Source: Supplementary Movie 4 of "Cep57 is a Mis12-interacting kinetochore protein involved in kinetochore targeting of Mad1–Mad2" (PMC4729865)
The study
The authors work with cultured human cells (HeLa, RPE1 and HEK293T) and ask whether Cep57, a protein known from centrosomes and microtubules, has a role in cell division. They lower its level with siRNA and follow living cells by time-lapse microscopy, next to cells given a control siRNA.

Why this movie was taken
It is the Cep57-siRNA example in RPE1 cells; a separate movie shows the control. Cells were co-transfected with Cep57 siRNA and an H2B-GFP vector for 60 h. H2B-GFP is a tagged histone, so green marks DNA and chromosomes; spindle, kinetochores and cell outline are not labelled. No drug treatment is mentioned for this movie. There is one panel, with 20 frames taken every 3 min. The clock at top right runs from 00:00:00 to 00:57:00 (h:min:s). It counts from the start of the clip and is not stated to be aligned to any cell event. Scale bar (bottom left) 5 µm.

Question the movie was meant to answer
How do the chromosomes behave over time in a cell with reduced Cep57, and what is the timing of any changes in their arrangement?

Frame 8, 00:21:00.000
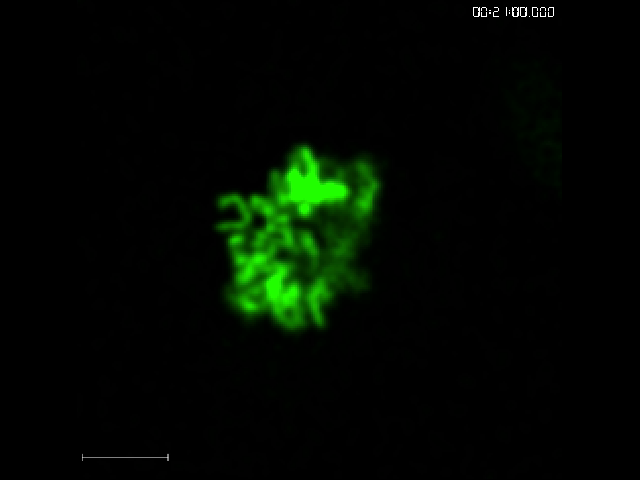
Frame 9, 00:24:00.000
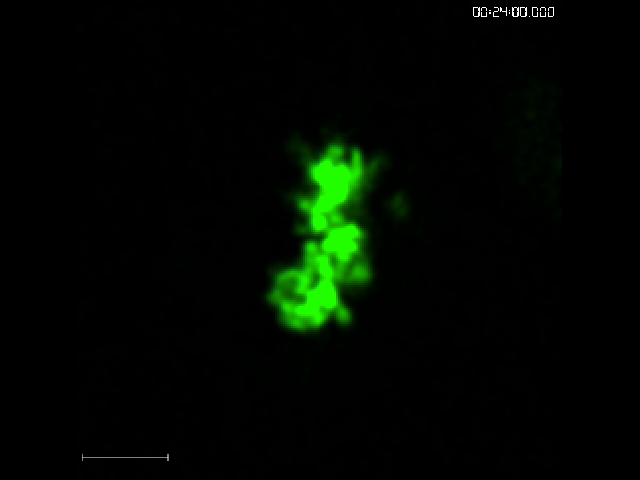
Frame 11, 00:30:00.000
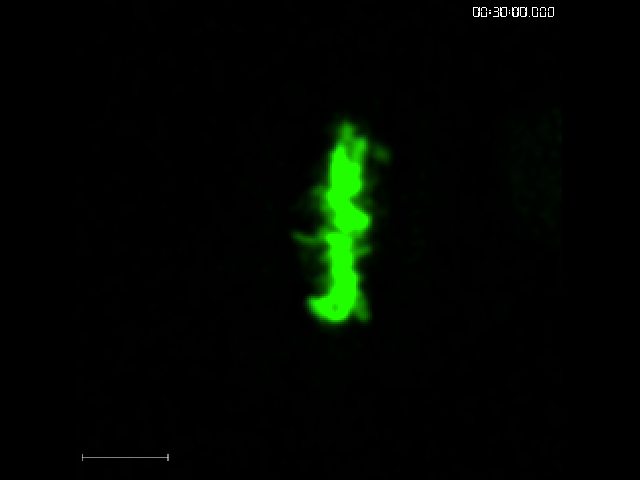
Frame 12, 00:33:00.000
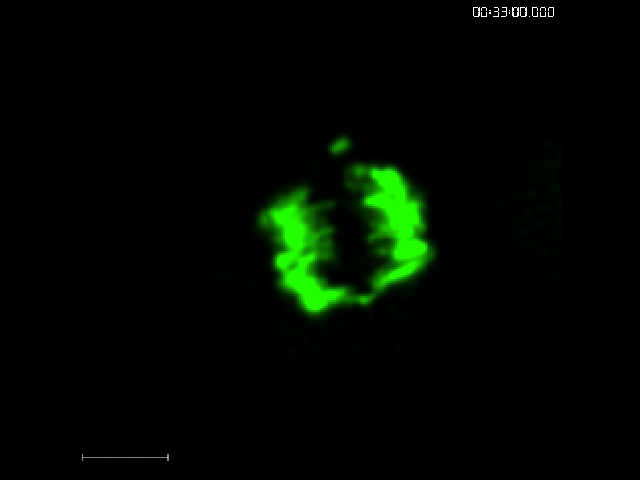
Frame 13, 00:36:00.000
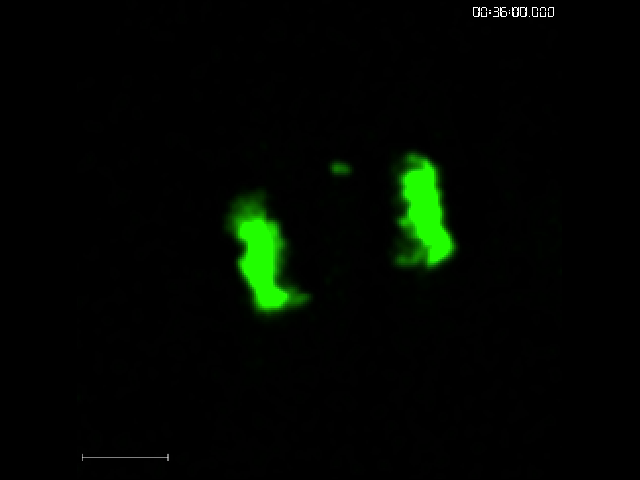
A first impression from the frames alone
Anaphase begins no more than about 6 min after a continuous plate forms, while alignment still looks incomplete. Seen: the band first becomes continuous at 27 min. At 30 min it still has a hooked end and a dim spot just beside its other end, and the sets are already about 6 µm apart at 33 min. Earlier notes give a plate phase of about 12 min for the control RPE1 cell. Established: one unattached kinetochore can sustain the spindle checkpoint. Inference: the cell may have entered anaphase before every kinetochore was properly attached, as a weakened checkpoint would allow. However, the spot may have been attached, perhaps merotelically, and so silent to the checkpoint. One cell cannot separate these.

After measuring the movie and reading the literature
Cell divides before one chromosome lines up
In one cell lacking Cep57, the chromosomes are pulled apart roughly 6 minutes after they form a line and while one small piece is still beside it; the source paper already marks this with arrows, and later papers disagree about the cause.

The cause cannot be tested here: only DNA is labelled, so neither checkpoint signalling nor attachment is visible. What is seen, in one cell, holds up.

In this Cep57-depleted RPE1 cell the chromosomes form a continuous bar by 27 min and are two sets nearly 6 µm apart by 33 min. At 3-min sampling the plate lasted 3 to 9 min. The RPE1 control goes from plate to anaphase in about 15 min, not 12.

The small body beside the plate is real and persists over five frames. It draws nearer the plate, from 3.7 to 2.4 to 1.9 µm off its axis, whichever threshold is used, then stays near the midplane as the sets leave it behind. That suggests a chromosome late in aligning but with some spindle attachment. The plate looked broader than the control's, but saturation makes this weak. The hooked end later carries a thin strand between the sets.

Neither of two control clips shows a straggler. The one other Cep57 clip, in HeLa, shows lagging material but after about 21 min of plate, so the combined event does not repeat (0 of 1).

None of this is new. Fig. 4a shows this same cell, with metaphase at 12 min and anaphase at 18 min after envelope breakdown and arrows on the same body, and the paper argues for premature anaphase from a weakened checkpoint. Its supplement adds caution. Misalignment was scored in 1 of 60 Cep57-depleted RPE1 movies, against 12 of 60 with lagging. Plates of 9 min or less, read by eye, occur in 6 of 20 depleted and 2 of 20 control cells; 6 min in 1 of 20 and 0 of 20. The example is therefore at the extreme of an overlapping range.

Two later studies found Cep57 loss gives misaligned and lagging chromosomes without a checkpoint defect. Watanabe and colleagues saw no early anaphase, no shortened arrest and no Mad1 loss in HeLa; the mouse study saw a normal checkpoint and suggested cell-type differences. Anaphase with misaligned and lagging chromosomes is established for weakened Mps1, and wrongly attached chromosomes can satisfy a working checkpoint.

I put a weakened checkpoint and a checkpoint-silent attachment level, at 40% each. Mad1 or Mad2 on the straggler's kinetochore just before anaphase, in RPE1 cells with rescue, would decide. The observation is sound but already published and interpreted, so interest is low.

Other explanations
(b) Attached, checkpoint-silent chromosome (merotelic or newly bi-oriented), with errors arising from spindle-pole or centriole defects: about 40%. For: motion toward the plate, midzone lag, the centrosomal mechanism of PMC6389942 and PMC6063474; such attachments can satisfy a working checkpoint (PMC10082326). Against: does not itself explain a 6-min plate; Watanabe reports delayed, not early, anaphase in misaligned Cep57-depleted cells.
(c) Ordinary variation in a selected fast cell: about 15%. For: control points in Fig. 4c reach about 18 min. In Supplementary Fig. 4c, read by eye, an aligned-to-anaphase time of 6 min or less occurs in 1 of 20 Cep57-siRNA and 0 of 20 control RPE1 cells, and 9 min or less in 6 of 20 versus 2 of 20, so short plates are not exclusive to depletion. Against: misalignment is 0 of 96 in controls, though only 1 of 60 with Cep57 siRNA.
(d) Fragment without a kinetochore, or debris: about 5%. For: small (about 1.2% of integrated signal in frame 12; an upper bound because the plate is saturated). Against: approach to the plate.
Image artefact: excluded by persistence over five frames at many times background.

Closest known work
Nearest: PMC4729865 (source, opened): same cell, timing and conclusion. What is left as new is only the measured approach of the spot to the plate.
PMC2408436 (opened, passages): Jelluma 2008, Mps1-T676A in U2OS; anaphase with misaligned and/or lagging chromosomes, both in 58% of missegregating cells, despite potent nocodazole arrest; same phenomenon, different protein.
PMC6389942 (opened, passages): Cep57 depletion in HeLa gives misalignment and lagging, but no premature anaphase and a normal checkpoint; conflicts with the source's mechanism.
PMC6063474 (opened, passages): Cep57 mutant MEFs have misaligned and lagging chromosomes with a normal checkpoint; suggests cell-type differences.
PMC10082326 (opened, passages): review of misaligned and lagging chromosomes that satisfy the checkpoint.
PMC11425217 (CCDC68; search listing only, not opened).

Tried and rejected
Plate width as proof of incomplete alignment: rejected, only the main plate is saturated. Integrated intensity to tell chromatid from chromosome: rejected, saturation and focus. Approach to the plate as an effect of threshold or axis fit: tested and not so. Same detached-object rule in the other movies: it finds the straggler in frames 9, 10, 12 and 13 (missing it in 11, where it merges) and a distant speck in the RPE1 control, but no detached body close to a pre-anaphase plate in either control or the HeLa Cep57 clip. The control speck is present before mitosis and is not a straggler. Control plate phase corrected from about 12 to about 15 min (bracket 12-18).
Against the premature-anaphase reading: HeLa Cep57 plate about 21 min; only 1 of 60 misaligned; control plates of 9 min or less in 2 of 20; two later papers without a checkpoint defect.

